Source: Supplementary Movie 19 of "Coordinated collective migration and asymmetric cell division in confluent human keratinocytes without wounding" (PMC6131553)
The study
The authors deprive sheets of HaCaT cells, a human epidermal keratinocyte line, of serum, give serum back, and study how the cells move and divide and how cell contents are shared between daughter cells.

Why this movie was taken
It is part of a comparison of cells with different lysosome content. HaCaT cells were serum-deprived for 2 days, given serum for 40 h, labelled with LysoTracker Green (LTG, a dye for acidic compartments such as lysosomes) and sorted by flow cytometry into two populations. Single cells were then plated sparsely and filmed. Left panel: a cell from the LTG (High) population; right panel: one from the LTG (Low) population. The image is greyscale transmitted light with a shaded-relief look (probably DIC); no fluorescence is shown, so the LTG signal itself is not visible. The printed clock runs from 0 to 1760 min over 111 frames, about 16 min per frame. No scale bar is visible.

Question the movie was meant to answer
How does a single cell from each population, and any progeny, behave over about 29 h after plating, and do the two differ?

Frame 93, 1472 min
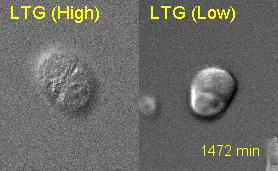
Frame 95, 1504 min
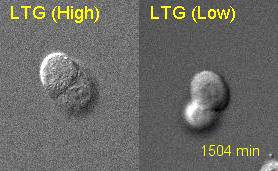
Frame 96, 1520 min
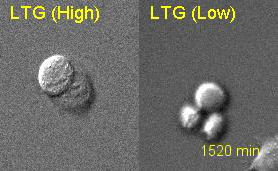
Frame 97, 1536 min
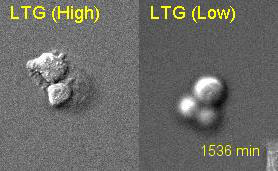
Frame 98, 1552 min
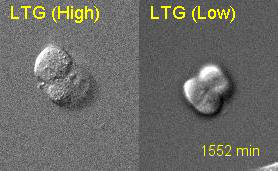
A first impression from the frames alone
Rotation seems to stall while the sisters are mitotic and to resume after they re-adhere. The probable hollow-bearing sister lies toward the bottom at 1472 min, and the rounding, dividing side stays at the lower left at 1504, 1520 and 1536 min. The pair axis changes by roughly 20-30° in 64 min, whereas the earlier pace would give about 100° or more. By 1568 min the long groove between sister pairs has swung again. Mitosis redirects cortical actomyosin to rounding and the furrow, and the flush contact is replaced by a cleft, so either the motor or the coupling could be lost. Identity at 1488-1504 min is inferred from position.

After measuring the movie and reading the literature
Spinning cell pair halts while its cells divide
In the one skin-cell pair that could be tested, turning that had lasted about 21 hours stopped when the first cell rounded up to divide, stayed off for at least about 65 to 80 minutes while both cells divided, and was clearly under way again in the four-cell group soon after.

What is missing comes first: there is one testable case (1 of 1 rotating doublets), and no label, drug or 4 min frames to test the cause. The LTG (High) pair could not serve as a second case, because it was barely turning (+4° per frame, against +30° in the Low pair by the same method). Movie 20 is too coarse.

A keratinocyte pair can spin on its substrate like a small turntable. The source paper counts such turns and shows this family in Fig. 7b. Does the spin stop when the cells divide?

In this family it does. Before the second mitosis a dark hollow marks one sister and moves counter-clockwise, about 27-55° per 16 min where cleanly tracked. At 1472 min that sister is at the bottom; one frame later the lower-left cell has rounded up. To 1552 min the sister-to-sister direction changes by only -13, 0, -1, -4 and -11°. Placement error leaves the 94-98 net between -40 and +9°. None of 76 clean interphase steps was as small as 16°, and none of 72 three-step runs was. Outline matching agrees, although at one step (95-96) a half-turn peak scores slightly higher; the one large and two small cells visible there argue against a half turn. Net rotation alone is a weaker test: if early turns are read by smallest angle, 2 of 68 interphase windows also cancel to 31° or less.

Two details need correcting. Both sisters divide within the window, so this is a stall through two staggered mitoses. And the restart time is not fixed: the 1552-1568 min step could be about +78 or -108°, or a small shift of a four-lobed figure. Turning is clear from 1584-1600 min, when the junction cross advances 24-39° per frame modulo 90°. Its sense is unresolved.

Mitotic rounding is the simplest explanation. Dividing cells dismantle adhesions and stress fibres (PMC4824460). Here rounding, blur and an 18 px shift coincide with the stall. That is timing, not proof. Motor, grip and coupling cannot be separated, so the first reader's mechanism is untested.

The paper counts rotations but, in the text and figures viewed, including Supplementary Fig. 11, does not report the stall. The nearest opened work is a simulation in which division interrupts or reverses rotation. Tate 2015 on paired keratinocytes could not be read. This is a real, expected event in one pair.

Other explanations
1. Loss of coupling between sisters alone, motor intact (about 12%). For: a cleft appears at 1488-1504 min while the other sister is still large. Against: the second sister rounds soon after and the colony moves and blurs, so grip also changes. No direct test.
2. Coincidental interphase-type pause (about 5%). For: under the continuous counter-clockwise reading median steps slow from 121 to 47° per 16 min over the cycle. Against: 0 of 76 interphase steps are 16° or less and the last step before the stall was 52-60°.
3. Sister swap or turning hidden by 16 min sampling (about 8%). For: hollow lost after frame 93; 180° rival outline peaks, one of them (95-96) slightly higher. Against: from 94 on a single rounded cell becomes two small daughters beside one large cell, so a 180° flip would be visible; full 360° turns repeated every interval would be needed.
4. Fluid or debris disturbance of a loosely held colony (about 5%). For: displacement, drifting debris. Against: debris beside the pair at frames 83-85 did not stop turning.
The wagon-wheel effect makes the sense and speed of the early doublet and of the four-cell stage uncertain, but gives no steps near zero in interphase.

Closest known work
Nearest opened: PMC4686989. Simulation in which division perturbs coherent rotation; asynchronous divisions give a transient disturbance and the same sense returns, synchronous ones reverse it in almost 60% of 200 runs. Same: division interrupts rotation, which returns. Differs: 40-80 model cells in an annulus, no rounding doublet. Left as new: one observed case of a freely placed keratinocyte doublet stopping through both mitoses.
PMC4824460 (opened): adhesion and stress-fibre disassembly, rounding and detachment in mitosis, and rotation of daughter pairs on micropatterns. Supplies the likely mechanism; no stall of an existing rotation in the passages read.
PMC9943890 (opened): T84 colony rotation; its introduction cites Siedlik et al. 2017 for division switching rotation direction. No doublet stall in the passages read.
PMC6904747 (opened): cites Tate 2015, 'Rotation is the primary motion of paired human epidermal keratinocytes', the closest system. Tate was not opened and may already describe this.
Not available: PMC5474845 (Siedlik), PMC3277511 and PMC4442815.

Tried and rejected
Dark-spot tracker: picked the outline shadow at frames 70-75, 77, 83 and 93, not used there. Ellipse axes: unreliable at frames 94-97 and for the round four-cell colony; debris-merged frame 83 dropped. Early clockwise steps of 50-60° at face value would need the sense to flip at about 90° per frame (around frames 30-38), so they are read as aliasing of a slowing counter-clockwise turn; this is an inference. Registration to settle the four-cell sense gave conflicting answers, and on the doublet control the outline gave a slightly higher 180° rival (-141, 0.74) than the true +33 (0.72). A line detector on the LTG (High) groove was noisy and was replaced by texture registration. Movie 20 too coarse.

